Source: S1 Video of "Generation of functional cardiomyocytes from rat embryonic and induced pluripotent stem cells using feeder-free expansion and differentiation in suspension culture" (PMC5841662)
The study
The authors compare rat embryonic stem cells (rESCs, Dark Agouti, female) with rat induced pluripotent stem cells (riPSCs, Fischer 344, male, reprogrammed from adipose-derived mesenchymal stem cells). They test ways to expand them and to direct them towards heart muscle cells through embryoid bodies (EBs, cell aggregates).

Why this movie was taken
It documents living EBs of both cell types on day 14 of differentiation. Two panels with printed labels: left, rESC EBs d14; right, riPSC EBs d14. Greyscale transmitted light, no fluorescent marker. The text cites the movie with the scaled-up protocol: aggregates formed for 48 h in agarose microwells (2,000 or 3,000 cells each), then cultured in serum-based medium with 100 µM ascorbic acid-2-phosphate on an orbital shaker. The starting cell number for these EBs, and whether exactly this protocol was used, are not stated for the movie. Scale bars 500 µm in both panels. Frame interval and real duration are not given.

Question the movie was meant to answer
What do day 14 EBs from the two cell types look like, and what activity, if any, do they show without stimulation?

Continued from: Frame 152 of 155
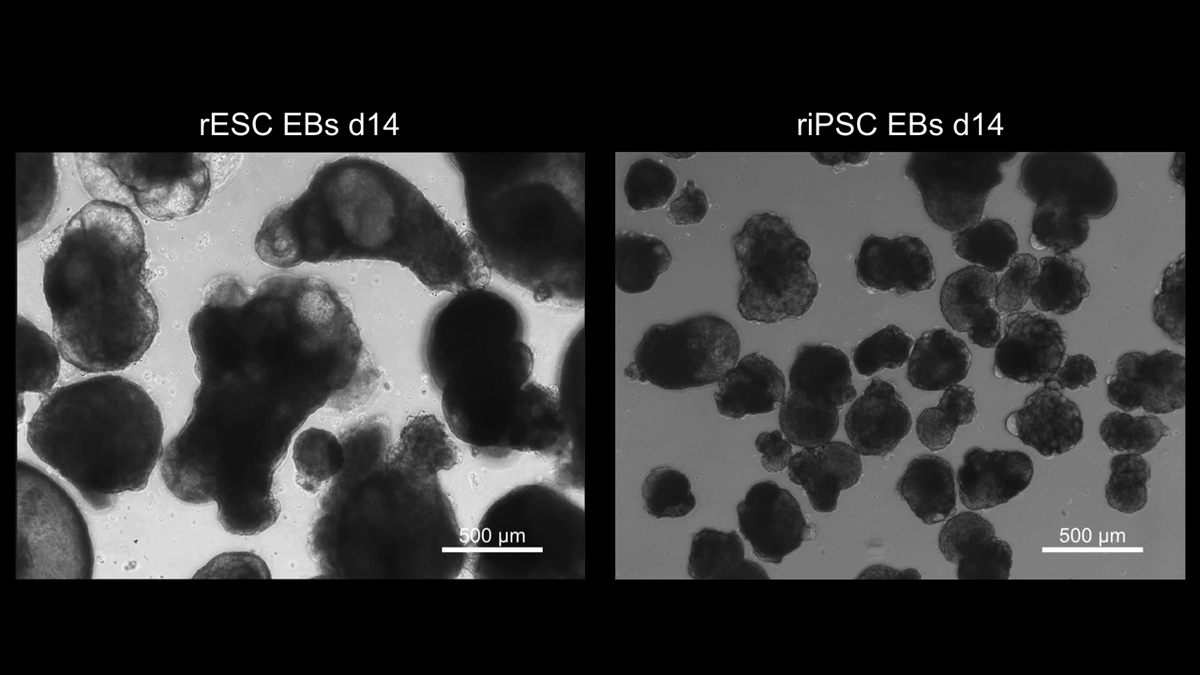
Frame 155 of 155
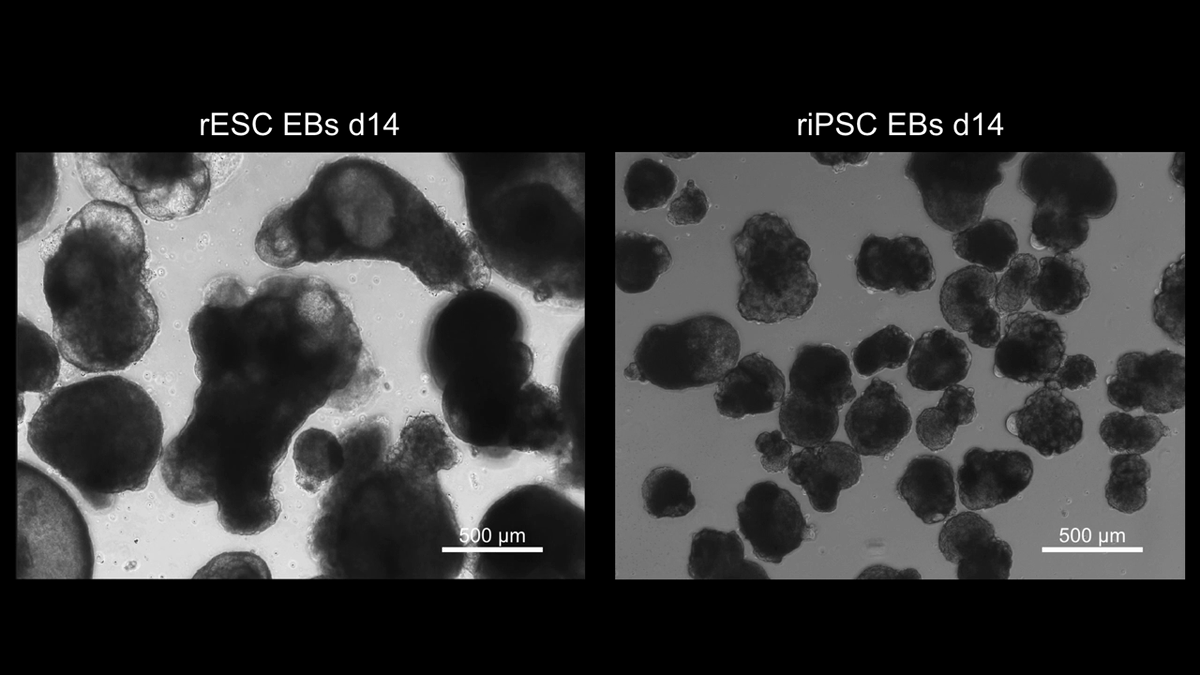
The EBs end the movie largely at rest. The lower rESC EB's blunt lobe finishes its recoil at frames 152–153, and the lobed, arched and waisted rESC EBs start nothing new. The whole picture, scale bar included, jumps by about a micrometre or less at frame 153, so the slight shifts then seen in all EBs are not contractions. This pause is shorter than the interval between beats of almost any active EB here, so it shows relaxed muscle between action potentials and not a loss of activity.

Across the movie, four rESC EBs have twitched repeatedly, about every 22–26, 26–29, 39 and 39–42 frames. At least ten riPSC EBs have done so too, at intervals from about 16 to more than 50 frames. Working muscle in both populations, probably cardiomyocytes with their own pacemakers, is the best explanation. The EBs differ plainly in form, rESC ones being larger, lobed and often cystic, but movement does not reveal which population makes more heart muscle. Cardiac markers and a known frame interval would be needed to compare yield and rate.

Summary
Embryoid bodies let pluripotent cells differentiate together into mixed tissues. In other EB systems, some mesoderm becomes immature cardiomyocytes, whose pacemaker currents and calcium cycling drive rhythmic shortening that drags on the surrounding tissue.

From frame 1, the rESC EBs are large and lobed, up to about 1.3–1.4 mm long among those fully in view, with pale regions that are probably fluid-filled cysts. The riPSC EBs are mostly compact, about 200–400 µm across, and often joined or waisted. These forms persist to frame 155, so growth, fusion and cyst filling are not visible.

EBs of both origins twitch repeatedly by about 1–5 µm and recoil. Among the rESC EBs, the dense edge-cut body starts at frames 16, 38, 61, 87, 110 and 136, pushing the arched EB beside it. The lower EB's outgrowth jumps outward at frames 32, 58, 87, 116 and 142, and was already displaced at frame 1. The lobed EB moves at about frames 25, 64, 103 and 142, and the waisted EB, more weakly, at 32, 74 and 113. At least ten riPSC EBs also beat, for example the snowman-shaped one at frames 37, 70, 104 and 140, the small round one at 31, 57, 84, 107 and 136, and the dense two-lobed one at 47 and 97. A few, such as the knobbly EB with the clear blister, stay still. Times are frame numbers only, because the real duration is unknown.

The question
The movie answers both parts. rESC EBs are larger, lobed and often cystic; riPSC EBs are smaller and mostly compact. EBs of both origins contract spontaneously and rhythmically, each at its own interval, about 22–42 frames in the rESC EBs and about 16 to more than 50 in the riPSC EBs. Still neighbours in the same frames rule out drift of the field as the cause, and orderly recoil at regular intervals argues against settling. Cardiomyocytes are the probable source, but no marker identifies them. Beats per second, twitch speed, cardiac yield and any difference between the cell origins cannot be judged, especially as strain and sex also differ and the riPSC field contains many more EBs. The image content renews only about every third frame, so the exact course of each twitch is not resolved.

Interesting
1. Neighbouring EBs keep separate rhythms even where one visibly pushes another, as the edge-cut rESC EB does to the arched one. The arch is probably a passive load with no active muscle coupled across the contact, since cardiomyocytes in direct contact tend to synchronise and compressed pairs of cardiac spheroids beat in step (PMC8313529). I am fairly sure of the pushing and less sure of the missing coupling. Calcium imaging across the contact and connexin 43 staining would test it.

2. In the lower rESC EB, the outgrowth peaks first and the blunt lobe follows about three frames later, in most beats. This may be conduction across the body or passive drag of softer tissue; my confidence in the order is good and in its cause low. Timed high-speed imaging with calcium imaging, reversible myosin inhibition and cardiac troponin T staining would separate these.

3. Several rESC EBs contain pale, thin-walled cavities that are rare in the riPSC EBs. They could be cysts lined by yolk-sac-like endoderm, suggesting a different lineage balance, or a consequence of greater size. I am fairly sure of the cavities but unsure of their lining; in mouse, cystic EBs showed an embryonic rather than extra-embryonic imprinting pattern (PMC4454777). Sections stained for SOX17, AFP and laminin, from size-matched EBs, would test this.

